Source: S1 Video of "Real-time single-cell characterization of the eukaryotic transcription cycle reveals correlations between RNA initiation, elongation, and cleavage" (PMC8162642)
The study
The authors film transcription of a reporter gene in living Drosophila melanogaster embryos and fit a model to the signal from each nucleus to estimate rates of RNA initiation, elongation and cleavage.

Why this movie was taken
It is an example of the main recording, in nuclear cycle 14. The reporter, inherited from the father, is driven by the hunchback P2 enhancer and promoter. Its RNA carries MS2 loops at the 5' end and PP7 loops at the 3' end, with a lacZ-based spacer between. Maternally supplied MCP-mCherry binds MS2 and PCP-eGFP binds PP7, so a site of nascent RNA can appear as a bright spot. Panels, left to right: mCherry (magenta), eGFP (green), merge (overlap looks white). Grey is Histone-iRFP, marking nuclei. Confocal maximum projections of 15 slices over 7 µm, one every 15 s. The clock, counted from the previous anaphase, runs from 3.50 to 15.75 min. Scale bar 10 µm. Position along the embryo is not stated.

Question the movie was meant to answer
When and where do the mCherry and eGFP signals appear in each nucleus, and how do the two compare over time?

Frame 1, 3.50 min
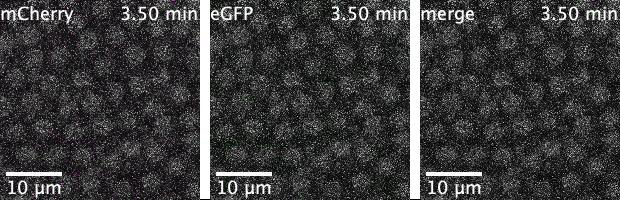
The nuclei here lie in the shared cytoplasm beneath the surface of a fly embryo, early in cycle 14, the long interphase in which the zygotic genome is broadly activated and membranes begin to enclose each nucleus. From other work, mitosis silences transcription, and nuclei must then reimport activators such as Bicoid, which drives the hunchback P2 promoter, before polymerase can reload.

Each nucleus should carry one paternal reporter locus, probably as paired sister copies once replicated. A polymerase leaving the promoter first makes the MS2 loops, which gather MCP-mCherry, and must cross the lacZ spacer before making the PP7 loops, which gather PCP-eGFP. The lag between the two signals therefore reports elongation, the rise of MCP reports initiation, and the loss of both reports cleavage and release of the RNA.

At 3.50 min the nuclei have re-formed as separate, rounded Histone-iRFP territories about 3 to 4 µm wide, but none shows a convincing spot of MCP or PCP. The reporter is therefore either still silent after division or carries too few nascent RNAs to be seen. Even unbound MCP barely registers in the image here, so the weakest sites could be hidden and this is only an approximate zero baseline.

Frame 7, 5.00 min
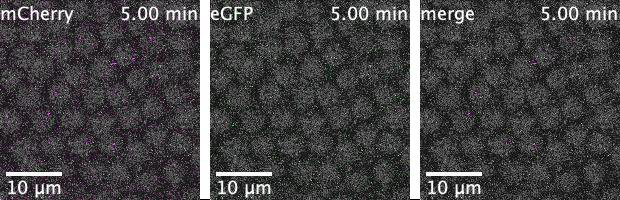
The first polymerases are probably now leaving the reporter promoter in a few nuclei. From about 4.50 to 4.75 min, faint compact MCP spots appear at a handful of nuclei, and by 5.00 min there are several, with no clear PCP partner. That is the order expected if young RNAs carry completed MS2 loops while their polymerases are still crossing the lacZ spacer. The spots are dim and few persist clearly from frame to frame, so some may be noise. The MCP background also jumps across the whole field at 4.50 min, so a change in how the image is displayed may have revealed sites that were already weakly active, and this first time is a latest estimate.

Most nuclei remain silent, so activation is not simultaneous. Likely reasons are chance in when activators and polymerase assemble at each promoter, and differences in how quickly a spot becomes detectable.

The Histone-iRFP territories also broaden, by roughly a sixth in diameter since 3.50 min, consistent with nuclei swelling as they import protein and chromatin loosens after mitosis. Their abrupt evening at 4.50 min belongs to the same display change.

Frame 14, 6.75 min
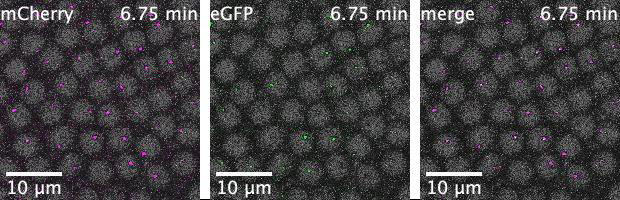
The reporter is now firing in many nuclei, and the first polymerases are reaching its 3' end. From 5.50 to 6.25 min MCP spots multiply and brighten, usually one per nucleus, as expected for a single paternal locus. The brightening probably means successive polymerases are loading behind the first, so nascent MS2 RNAs accumulate on each gene. Several sites now persist between frames, supporting real transcription rather than noise.

PCP follows: one convincing spot at 6.00 min, several by 6.50 min and more at 6.75 min, mostly at sites already marked by MCP. In two neighbouring nuclei, MCP is visible by about 5.50 min and PCP from 6.50 min, a lag of roughly one minute. This fits polymerases crossing the lacZ spacer, although different detection thresholds could shift the apparent lag.

Many MCP spots still lack PCP and some nuclei show neither, so loci remain out of step. Nothing yet shows cleavage.

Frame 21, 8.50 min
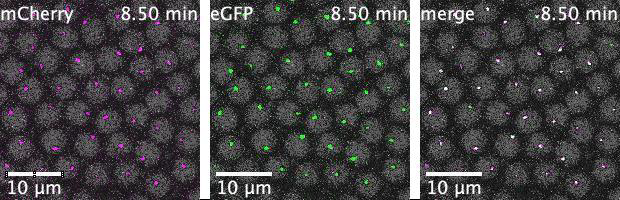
The reporter gene is now probably carrying polymerases along its whole length in most nuclei. At 6.75 min only a minority of loci had PCP; between 7.00 and 8.00 min PCP appears at site after site, until by 8.50 min nearly every nucleus has a spot, usually coinciding with MCP. Leading polymerases have thus crossed the lacZ spacer, and those behind them add further PP7-bearing RNAs before earlier ones are released.

Loci differ in timing: PCP becomes persistent anywhere from about 6.50 to 8.40 min in most nuclei, a spread of about two minutes, and MCP onsets had been similarly staggered. The spread therefore probably reflects mainly staggered initiation, plus differences in elongation.

The genes are still filling. PCP brightens by about 30% between about 8.00 and 8.50 min at almost every locus, while MCP rises only slightly, so RNAs are reaching the 3' end faster than cleavage removes them. PCP looking stronger than MCP does not mean more 3' RNA, since the fluorophores and display scales differ.

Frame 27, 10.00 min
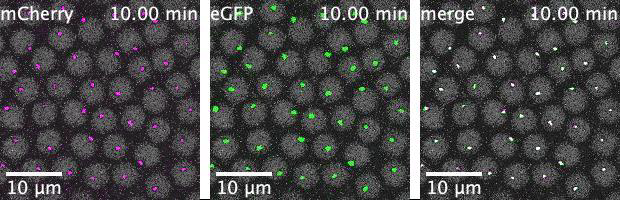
The reporter genes are still filling with RNA, faster at the 3' end than at the 5' end. Nearly every nucleus keeps a single site carrying both MCP and PCP from 8.50 to 10.00 min, and PCP grows by about 40% at the typical locus, at almost all of them. Arrivals at the 3' end therefore still outpace cleavage and release, although the rise is slower than before 8.50 min, as expected if release is catching up.

Late loci contribute: two nuclei with faint PCP at 8.50 min brighten to nearly match their neighbours by about 9.50 to 10.00 min. They are not the whole story, because sites already strong in PCP also keep brightening.

MCP rises less, by about 15%, with about half the loci gaining and only a few losing signal. Promoters are thus probably still loading polymerase. PCP is expected to go on rising after MCP begins to level, because each new RNA adds MCP first and PCP only after the spacer has been crossed, and it keeps both until cleavage.

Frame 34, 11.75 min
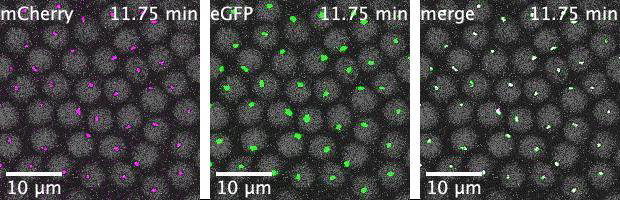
MCP has now levelled off across the reporter loci while PCP is still climbing, so a growing share of the nascent RNAs appears to have reached the 3' end. From 10.00 to 11.75 min the typical MCP signal is unchanged, whereas PCP gains about another 20%, at most loci, and hardly any fall. If MCP reports all RNAs still attached, the total is steady and cleavage is probably slow enough for finished RNAs to collect near the 3' end. mCherry loss could instead mask continued growth in MCP.

Two adjacent nuclei stand out. Their PCP grows from about 11.00 min and is clearly larger by 11.75 min. MCP also strengthens in one of them, which points to a fresh run of initiation there, whereas slower cleavage alone would mainly hold back RNAs at the 3' end.

One weakly active locus does the opposite: its MCP fades into the background by about 11.25 min while PCP remains, as expected if initiation stopped and the last polymerases or their RNAs are still near the 3' end.

One PCP site looks stretched at 11.75 min, perhaps from sister copies separating slightly or the locus moving during the scan; a single frame cannot tell.

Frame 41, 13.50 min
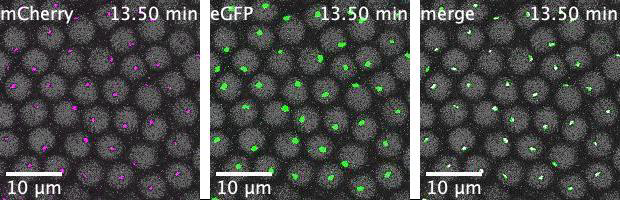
PCP has now reached a plateau across the reporter loci while MCP begins a gradual decline, so RNA release at the 3' end now roughly matches arrival. From 11.75 to 13.50 min PCP is nearly steady at the typical locus, and MCP falls by about 15%, at about half the loci. Initiation may be slackening, but mCherry loss would look similar: in the study's interlaced-loop recording, where both loop types share one stretch of RNA, MCP also fades relative to PCP.

Single genes show release more clearly. At one locus MCP roughly halves between 11.50 and 12.00 min, and PCP holds until about 13.00 min before falling by a quarter by 13.50 min. MCP leads and PCP follows after a delay comparable to the lag at switch-on, as expected if fewer polymerases started and those already loaded ran off. The locus that had lost MCP earlier also begins to lose PCP.

The two genes that had surged shed part of their RNA load. In one, PCP and MCP shrink by about 12.25 min, but PCP is large again at 13.50 min; in the other PCP falls more gradually. A locus shifting within the imaged volume could contribute.

The stretched PCP site soon became compact again, which favours brief locus motion over lasting separation of sister copies.

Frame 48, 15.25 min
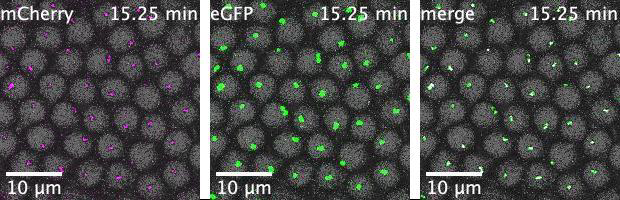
The reporter still carries nascent RNA at nearly every locus, but MCP is falling broadly while PCP mostly holds. From 13.50 to 15.25 min the typical MCP signal drops by about a fifth or more, at more than half the loci, and in a few it nearly vanishes beside a persistent PCP site. Fewer polymerases may be loading while RNAs near the 3' end await cleavage, but mCherry loss probably contributes, since a decline shared by so many loci is also what bleaching would produce. One nucleus instead ends with stronger MCP, so the fall is not uniform.

The gene whose MCP had dropped first completes its loss of PCP, reaching about half its earlier level by 14.00 min and then levelling off, so release outpaced arrival there before a lower balance was reached.

In another nucleus the replicated copies may now be separating. Its PCP site stretches briefly at 13.75 min, then stays two-lobed from 14.50 through 15.25 min. This persistence fits two sister copies, each carrying nascent RNA, better than a single-frame stretch does, although repeated movement during the scan remains possible. Its MCP also weakens sharply by 15.25 min. A second nucleus shows an elongated site only at 15.25 min, too briefly to judge.

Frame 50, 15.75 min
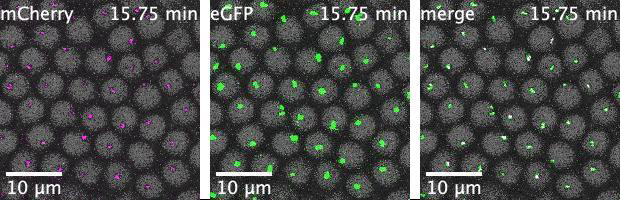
The reporter ends the movie still carrying nascent RNA at nearly every locus, with each gene's load varying against a weakened MCP signal overall. In two neighbouring nuclei MCP becomes stronger and more compact from 15.25 to 15.75 min while PCP stays present, suggesting renewed initiation, though half a minute is too short to exclude flicker. The nucleus I described as ending with stronger MCP does not keep that gain: MCP falls while its PCP stays large.

The weak locus that had lost MCP by about 11.25 min is now close to empty. Its PCP, already declining since about 13.00 min, drops to roughly a third of its peak by 15.75 min with MCP still absent, as the release of the last RNAs would produce, although a deeper nucleus would also look dimmer.

The two-lobed PCP site draws together at 15.50 min, then shows two distinct foci at 15.75 min. This strengthens the case for sister copies that are both transcribed and moving relative to each other. The other elongated site becomes compact again, so motion is likelier there.

PCP persists widely, so no coordinated shutdown appears before recording ends, but the low MCP leaves open whether initiation is winding down.

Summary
Early in cycle 14, each nucleus restarts transcription of one paternal reporter locus after mitosis. Polymerases leaving the hunchback P2 promoter make MS2 loops that gather MCP, cross the lacZ spacer, then make PP7 loops that gather PCP; cleavage later releases both.

At 3.50 min no convincing site was visible. Faint MCP sites appeared from about 4.50 to 4.75 min and multiplied to 6.75 min, while PCP emerged from about 6.00 min. By 8.50 min nearly every nucleus had a site, usually carrying both signals. Onsets were staggered by about two minutes or more, probably mainly through initiation.

The genes kept filling after that. PCP rose by about 40% from 8.50 to 10.00 min and another 20% by 11.75 min, then levelled off. MCP levelled earlier, near 10.00 min, and declined from about 12 min, ending roughly a third lower at the typical locus. Two adjacent loci surged in PCP at 11.75 min and subsided. A few loci lost MCP and then PCP. No coordinated shutdown occurred by 15.75 min.

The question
Largely answered for timing. MCP appears first, PCP follows at the same sites, and the two then coincide. Followed locus by locus, PCP became persistent about 1.5 min after MCP at the typical site, mostly between about 0.75 and 1.75 min, though detection thresholds and 15 s sampling limit precision. Afterwards the two diverge: MCP reaches its plateau sooner and declines sooner, while PCP climbs until about 12 min and holds.

That late divergence cannot be read as slowing initiation alone. In the study's interlaced recording, where both loops share one stretch of RNA, MCP also fades relative to PCP, so mCherry loss or weak-signal clipping probably contributes.

Initiation, elongation and cleavage rates need calibrated single-locus traces and the model. Position along the embryo cannot be compared, since it is not stated.

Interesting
1. One PCP site stayed two-lobed from 14.50 min, drew together at 15.50 and showed two foci at 15.75 min. Sister copies may both be transcribed while moving relative to each other. Moderate confidence; tag the locus DNA beside the reporter and image faster in 3D.

2. Two adjacent nuclei peaked together at 11.75 min, and one later grew again alone. This could be coincident bursting or a shared local input, such as activator level. Low confidence from one pair; correlate neighbouring traces across many embryos, against shuffled pairs, while imaging Bicoid.

3. At one locus MCP halved by 12.00 min and PCP halved between 13.00 and 14.00 min; at another MCP vanished by 11.25 min and PCP faded from about 13.00 min. The order matches polymerases running off after initiation drops, which bleaching alone would not explain. Moderate to low confidence from two loci; align many such falls on the MCP drop and compare the delay with the lag at switch-on, also with the fluorophores swapped.

